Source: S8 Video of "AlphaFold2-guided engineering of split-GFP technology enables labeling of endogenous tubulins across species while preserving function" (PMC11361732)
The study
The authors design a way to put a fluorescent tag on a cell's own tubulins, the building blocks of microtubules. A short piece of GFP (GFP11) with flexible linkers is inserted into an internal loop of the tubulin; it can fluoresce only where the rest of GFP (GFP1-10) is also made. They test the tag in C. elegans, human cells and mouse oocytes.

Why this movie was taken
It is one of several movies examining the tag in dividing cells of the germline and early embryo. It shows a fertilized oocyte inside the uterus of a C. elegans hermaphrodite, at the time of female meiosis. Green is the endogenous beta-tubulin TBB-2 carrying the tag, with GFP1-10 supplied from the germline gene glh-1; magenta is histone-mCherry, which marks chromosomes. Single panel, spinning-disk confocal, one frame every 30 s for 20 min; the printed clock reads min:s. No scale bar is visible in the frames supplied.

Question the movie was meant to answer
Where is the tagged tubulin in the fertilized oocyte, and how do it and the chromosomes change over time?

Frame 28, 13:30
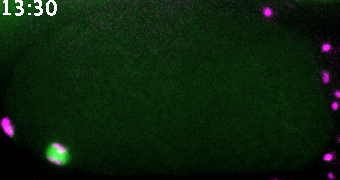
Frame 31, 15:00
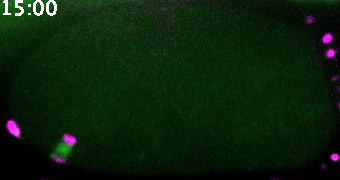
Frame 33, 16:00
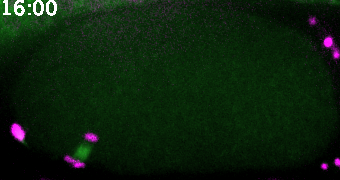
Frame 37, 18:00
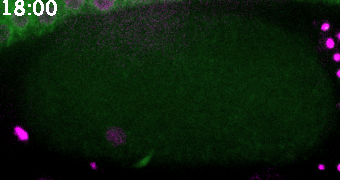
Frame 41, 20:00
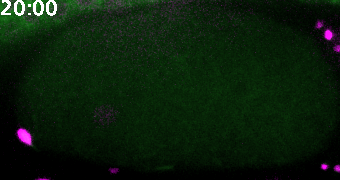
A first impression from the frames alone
The second midzone is released from both chromosome sets and travels along the cortex as an independent bundle. Seen: at 16:00 a gap separates the TBB-2 column from the retained set. By 17:00 the column no longer lies between the sets. From 16:30 to 20:00 it slides along the oocyte edge away from the discarded set, covering about twice that set's distance by eye, fastest until about 18:00 and then slowing. It also tilts, curves against the cortex and thins. Known: a midzone normally ends as a midbody between the daughter cells. Inference: this bundle leaves the line between the sets, so either the abscission site is displaced sideways or the bundle has come loose inside the oocyte and is carried by cortical flow. The first midzone did not do this: it stayed between its sets until it dissolved at about 07:30.

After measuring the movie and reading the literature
Spindle remnant drifts along the egg's edge
In the one worm egg filmed, the leftover spindle bundle from the second polar body division swings flat against the egg's edge, separates in the image from both chromosome sets and drifts about 12 micrometres while fading; what moves it, and whether it is inside the egg, is untested.

First, the limits. This is one egg and one second meiotic division. The claim of release needs z-stacks with a membrane marker, and the claim of cortical flow needs myosin imaging; neither can be run on these files. My own flow measurement was inconclusive, and no call remained for another.

At the end of female meiosis, half the chromatids are pinched off into a second polar body (PB2), and the microtubule column between the sets, the midzone, must be cleared. Until 16:00 it lies between PB2 and the retained set. By 17:00 it is 13 px off that line, and later about 50 px. From 16:30 to 20:00 it travels 77 px, about 12 µm, along the edge. It slows from about 6 to 1-2 µm/min, flattens, and by 20:00 has lost about 97% of its 15:00 signal while cytoplasmic green stays steady. Drift and repeated frames do not explain this.

The picture of an independent traveller needs narrowing. The drift began earlier: from 15:00 to 16:30 bundle, PB2 and retained set moved the same way. The bundle outran PB2 only between 16:30 and 18:30. From 18:00 to 20:00 the two moved almost equally, about 22 and 21 px. Frames at 18:00 and 18:30 also show a focus or tilt change, and PB2 leaves the plane. Separation grew before that change and was still large after it, so it is not only a focus effect, but a tether out of plane is not excluded. Nor is it shown that the bundle is inside the oocyte: at 19:00-20:00 its centre is 2-8 px beyond the half-maximum cytoplasm edge.

Meiosis I was also less different than described. At 07:30 its midzone is a band hugging the cortex between PB1 and the retained set, and PB1 then carries a green tail. The bend occurred in 2 of 2 divisions of this egg; the drift away in 1 of 2.

My preferred account, at 55%, is a disassembling midzone or midbody remnant sharing a surface motion. Anaphase streaming is known. A displaced midbody at the membrane is the main rival.

S7C Fig shows one unlabelled frame of the bundle beside PB2, and the text says only that meiosis matched earlier work. The nearest paper opened, PMC10775986, bends or breaks the spindle by depleting crosslinkers. What may be new is one untracked remnant's journey. No other movie opened covers the stage. It is a modest lead.

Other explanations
1. Displaced midbody at or just outside the membrane (25%). For: at frames 39-41 the bundle centre (y 166-167) lies 2-8 px (0.3-1.3 µm) beyond the half-maximum cytoplasm edge on both sides (y 159-164); at 37-38 its inner end projects into cytoplasm; PB1 has a tail too. Against: at frames 35-36 it lies at or inside the edge; the offset is near the limit of the image; no membrane marker.
2. Still tethered to PB2 or, less likely, the pronucleus out of plane (15%). For: focus change at 37-38, PB2 leaves the plane, equal motion of bundle and PB2 afterwards, outer end tapering towards PB2, weak signal (6-13 grey levels) along the gap at frame 36. Against: near PB2 the line falls to 1-2 grey levels at 37-41, but this is weak evidence because PB2 is out of plane.
3. Local turning or sliding of the egg surface in the shell (about 4%). For: PB2 and bundle share motion while PB1 stays. Against: they move unequally at frames 34-36, and the outline hardly shifts.
4. Stage drift, bleaching or display artefact (about 1%).

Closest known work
Nearest: PMC10775986 (opened in passages). C. elegans oocytes filmed in utero with GFP::tubulin and mCherry::H2B; double crosslinker depletions bend or break the anaphase B spindle in a myosin-dependent way, while controls elongate straight. Same: imaging and bending. Left as new: an intact meiosis II midzone leaving both sets and moving along the edge, in an egg with no depletion (levamisole-treated), 1 of 1.
PMC11288632 (opened in passages): meiotic streaming moves sperm contents, more once the ER disperses. Same: candidate carrier. Differs: no midzone remnant.
PMC7571700 (opened in passages): contractile ring becomes a midbody tube; cortical ingression in meiosis I. Differs: remnant not followed.
PMC10569601 (opened in passages): actomyosin in meiosis I; remnant not mentioned there.
PMC8225387 (opened in passages): microtubules fall to 1306-1511 in late anaphase I; meiosis II tomograms stop at mid anaphase. Fits the fading, not the travel.
PMC5087666 (opened, one passage; abstract): C. elegans midbodies released and phagocytosed; that passage concerns embryonic midbodies.
PMC1635065 (opened in passages): PB1 lies in an eggshell layer.
PMC7760350 (abstract only): ascidian PB1 midbody remnant marks the PB2 site.
PMC10654508 (abstract only): mouse meiotic midbody remnants.

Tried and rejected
- Flow by texture correlation: inconclusive, not negative. Correlation 0.05-0.14 with inconsistent shifts; controls PB1 0.90-0.97 and bundle 0.79. The controls are bright objects, so they do not show that the method could see flow in dim cytoplasm.
- PB1's green tail as bleed-through: not favoured. PB1 green 57 against 26 for sperm at frame 33, offset towards the tail; but 20 against 30 at frames 37-38, which I read as focus or tilt.
- Drift, duplicated frames, bleaching: rejected.
- S1, S2, S7, S9 as replicates: wrong stage or cell type.
- Independent travel throughout 16:30-20:00: rejected; from frame 37 bundle and PB2 move alike.
- Searches on meiotic midbody fate, polar body cytokinesis, spindle remnants and streaming: no title or opening describes this; unopened papers' movies were not checked.

